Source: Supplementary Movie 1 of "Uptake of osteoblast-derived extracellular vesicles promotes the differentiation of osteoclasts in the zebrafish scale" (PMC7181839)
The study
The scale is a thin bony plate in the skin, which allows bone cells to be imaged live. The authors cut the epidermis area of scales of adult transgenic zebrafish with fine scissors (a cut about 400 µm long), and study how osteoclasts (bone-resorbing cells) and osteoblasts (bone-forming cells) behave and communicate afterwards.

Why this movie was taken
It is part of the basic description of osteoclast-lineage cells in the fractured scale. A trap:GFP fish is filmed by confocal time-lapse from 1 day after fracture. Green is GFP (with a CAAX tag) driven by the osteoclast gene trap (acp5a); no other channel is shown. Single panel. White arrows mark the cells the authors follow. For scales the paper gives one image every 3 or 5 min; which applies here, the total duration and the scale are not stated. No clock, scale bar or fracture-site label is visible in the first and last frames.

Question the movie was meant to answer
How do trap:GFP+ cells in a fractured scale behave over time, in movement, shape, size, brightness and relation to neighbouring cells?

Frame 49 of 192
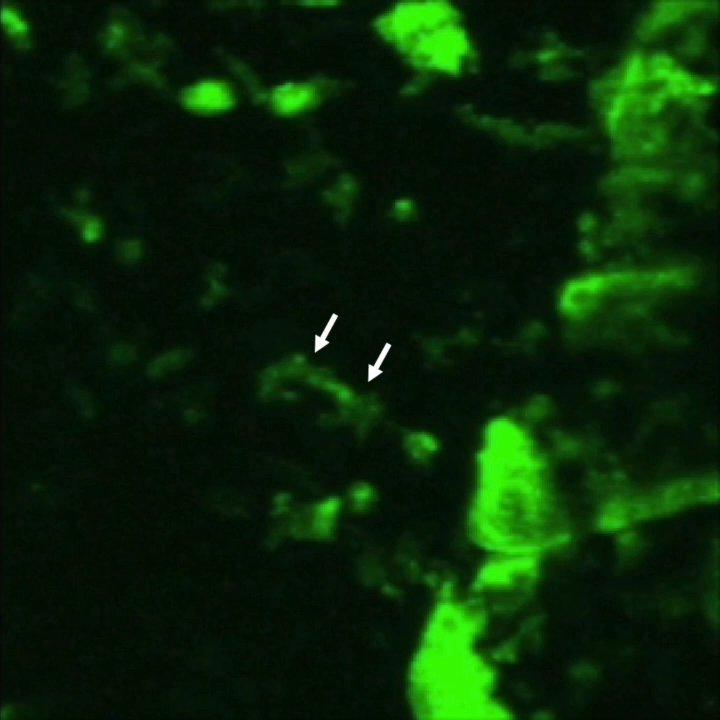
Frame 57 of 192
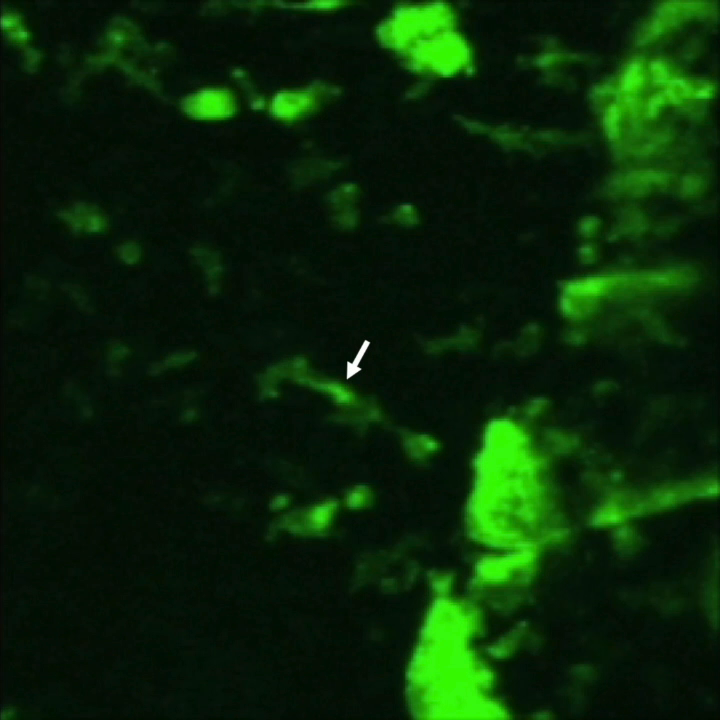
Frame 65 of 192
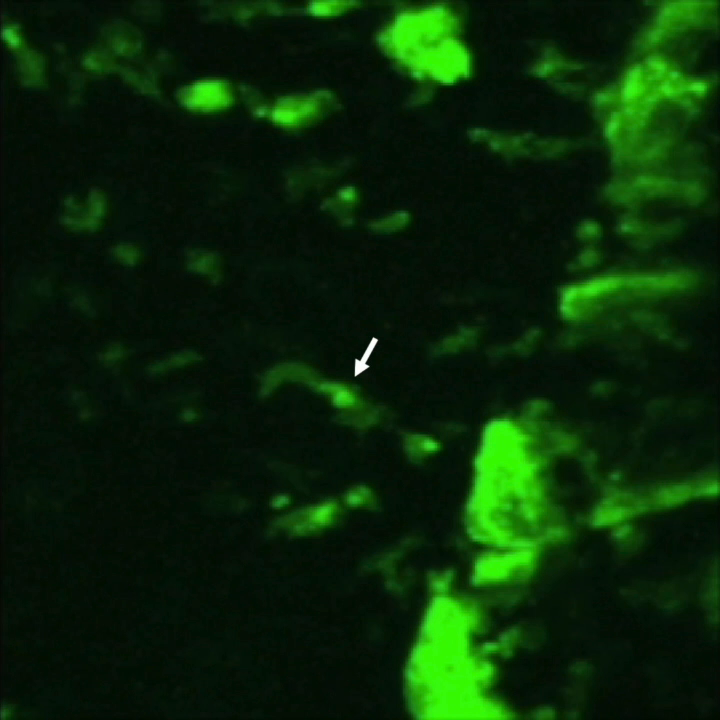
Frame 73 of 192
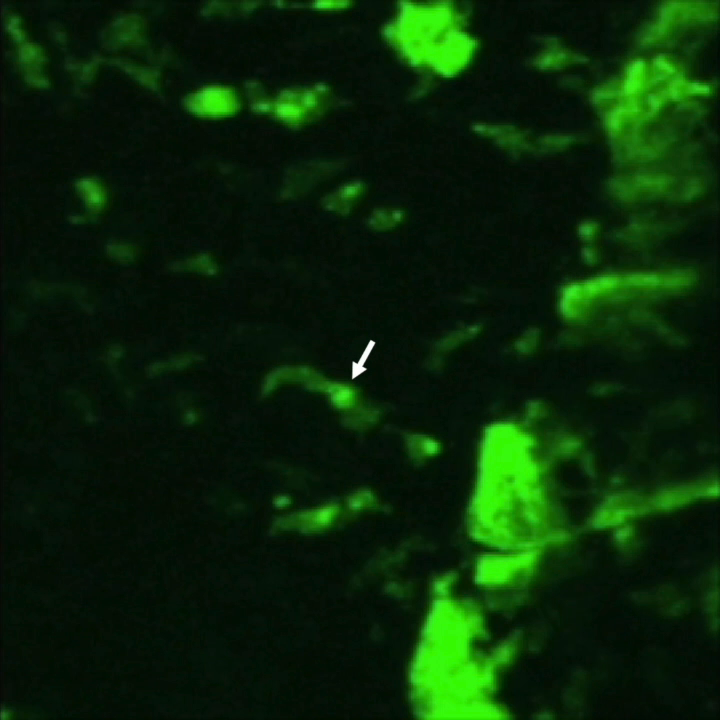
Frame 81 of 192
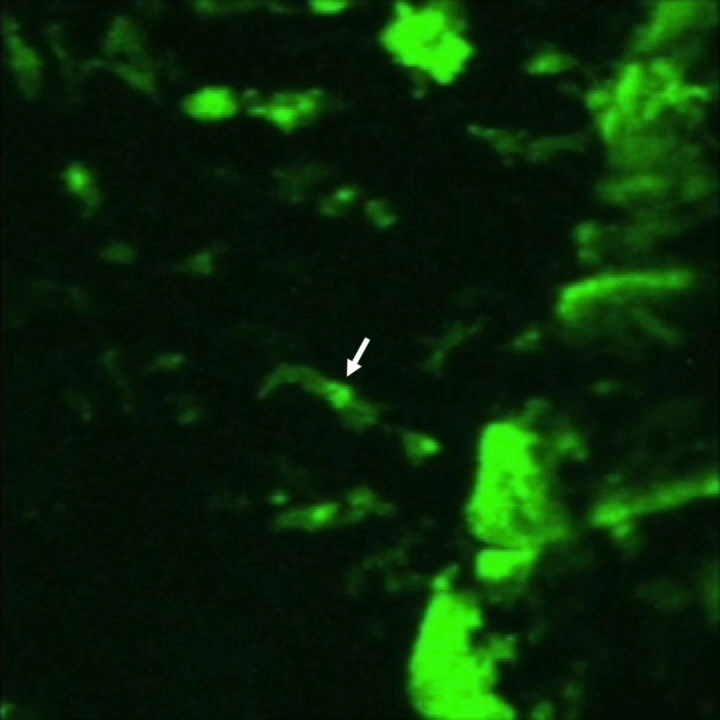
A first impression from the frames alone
The pair collapses from both ends onto the original contact site instead of one cell travelling into the other. Seen: the bright strand appears across the gap at frame 49, becomes a knot there by frames 65-75, and the knot stays nearly in place while the first cell's far arm (frames 105-153) and then the second cell's dim body (frames 149-161) shorten toward it. Compaction reverses on the way, with beading at 129 and a spindle at 137. Established: osteoclast precursors adhere through actin-rich contacts before membranes merge. Inference: the contact site may act as the anchor and contraction centre of the new unit, so that shape integration lags far behind first contact (about 14 images from joining to a single outline). A stationary cell body lying at the junction, with overlap of the second cell, could give the same picture.

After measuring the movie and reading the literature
Joining osteoclast precursors compact onto one cell's bright spot
In the one pair that could be followed, two bone-resorbing cell precursors touch and draw in their outer ends towards a bright spot that hardly moves, but that spot lies beside a bright point the second cell already had before they touched, so the movie does not show that the contact itself pulls the cells together.

Whether these cells fused, and what force drew them together, cannot be tested here: there is one colour, no nuclear label and no depth. Everything below rests on 1 pair in 1 movie; 3 other movies gave no usable repeat.

The paper uses this movie to show two osteoclast-lineage cells fusing in a fractured zebrafish scale. The first reader proposed that the pair collapses from both ends onto the place where they first touched, making the contact an anchor and contraction centre.

The geometry largely holds. The file contains 24 real images. The weakest point between the cells jumps from 24 to 71 grey levels at image 7 (frame 49), so joining is abrupt. A knot then stays within a few pixels. The first cell's far edge moves 44 pixels inward, slowly; the second cell's lobe holds still through image 19 and then withdraws quickly. Projected area falls by 44%. A compact outline appears about 14 images after joining, 42 or 70 minutes at the paper's two possible intervals. Collapse is incomplete: a bead and a thin process remain. The claimed reversal at frames 129-137 is not supported; the edge does not go back, and image 17 looks like a local focus change.

The inference is weaker. The knot does not arise in an empty gap. In 6 of 6 images before contact the second cell carries a bright spot about 4-9 pixels from the later knot. The spot is weak and, in image 5, not that cell's brightest point, so the match is good but not decisive. The reader named a stationary cell body at the junction as an alternative, and the pixels favour it. Of two neighbours, one condenses into a bright fixed spot with only a faint link to the pair, whereas the other loses its knot and spreads. The pair's knot also keeps growing, unlike the neighbour's spot. The reporter is membrane-bound GFP-CAAX, and most in vivo images were Z-projections; rounding, folding or overlap can therefore look like a bright knot.

The steepest brightening coincides with contact, and a strand leads into the knot, so a role for the contact is possible but not shown.

The paper reports fusion with larger, brighter products, but not this sequence. The nearest paper opened describes medaka osteoclasts becoming static and rounded after fusion in vivo; culture work describes fusion between partners of divergent motility and more multinucleation when myosin light chain kinase is inhibited. What is left as new is the node's position and the timing of shortening in one pair: a moving cell joins a nearly stationary one, and the joined object rounds up beside the point of contact.

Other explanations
1. Contact site as anchor and contraction centre (first reader; about 15%). Untested mechanism: no actin, myosin or force readout. For: timing of brightening, strand, inward movement of both ends, continued growth of the knot unlike the neighbour. Against: a spot pre-dates contact on cell 2's side (6 of 6 images); 1 of 2 neighbours compacts at a fixed place without a broad contact. In culture, inhibiting myosin light chain kinase promoted osteoclast hypermultinucleation; that does not exclude contraction after fusion.
2. Overlap without fusion, one cell on the other in a Z-projection (about 20%). For: membrane label and projection; 'from top' contact is a described class. Against: the pair behaves as one object for 18 images with the cell 1 link at 65 or more. Not excluded.
3. The lobe of cell 2 is lost or leaves focus instead of being drawn in (about 10%). For: the knot-lobe path falls 103 -> 43 -> 25 in images 19-21 and pair signal falls 281k -> 251k from image 20 to 21. Against: a thin process remains and the knot sum rises 97k -> 113k over images 19-21, with clipping hiding more.
Stage drift and repeated frames are excluded as the cause.

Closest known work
Nearest: PMC7657398 (passages read): medaka in vivo; differentiating osteoclasts slow down, fuse in confocal time-lapse, and are static and rounded after fusion. Same: live fish, rounding and immobility after fusion. Left as new here: only the position of the bright node and the order and lag of shortening, in 1 pair. Its movies were not viewed.
PMC6221100 (passages read): human osteoclast time-lapse; fusion by broad contact, phagocytic cup, tube or from top, mostly between partners of divergent motility. Same: one relatively static partner. Differs: culture; in the passages read, no shape change after contact.
PMC5550915 (passages read): actin zipper at the contact zone, myosin IIA beside it; myosin light chain kinase inhibition promoted hypermultinucleation. No whole-pair collapse in the passages read.
PMC12558046 (passages read): from contact by a nanotube-like process to fusion of cytoplasms within 90 min. Movie 1's 14 images would be 42 or 70 min; the endpoint differs.
PMC3349023 (passages read): precursors migrate to each other and touch by membrane extensions before fusion, in culture.
PMC7554939 (passages read): review of linkage types and content exchange before membrane fusion.
PMC4048669 (not opened; opening seen): heterogeneity between fusion partners.

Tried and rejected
Stage drift as cause of the stationary knot: rejected with landmark registration; landmarks disagreed and several were unstable, so only the steadiest was used. More time points than images: only 24 real images. Compaction reversal at 129/137: far-arm edge does not return and image 17 looks like a local focus change. Conservation of GFP: not decidable, because of clipping, arrow masking and unknown display scaling. Bottleneck measure checked on a visible case: low for the faint link to the neighbour (20 or less), jumping 24 -> 71 at the visible joining. Neighbours as comparison: 1 of 2 compacts, 1 of 2 spreads; not a clean control. Repetition in Movies 2, 5 and 6: no usable second pair. Not run: a chance test for the spot-knot match.

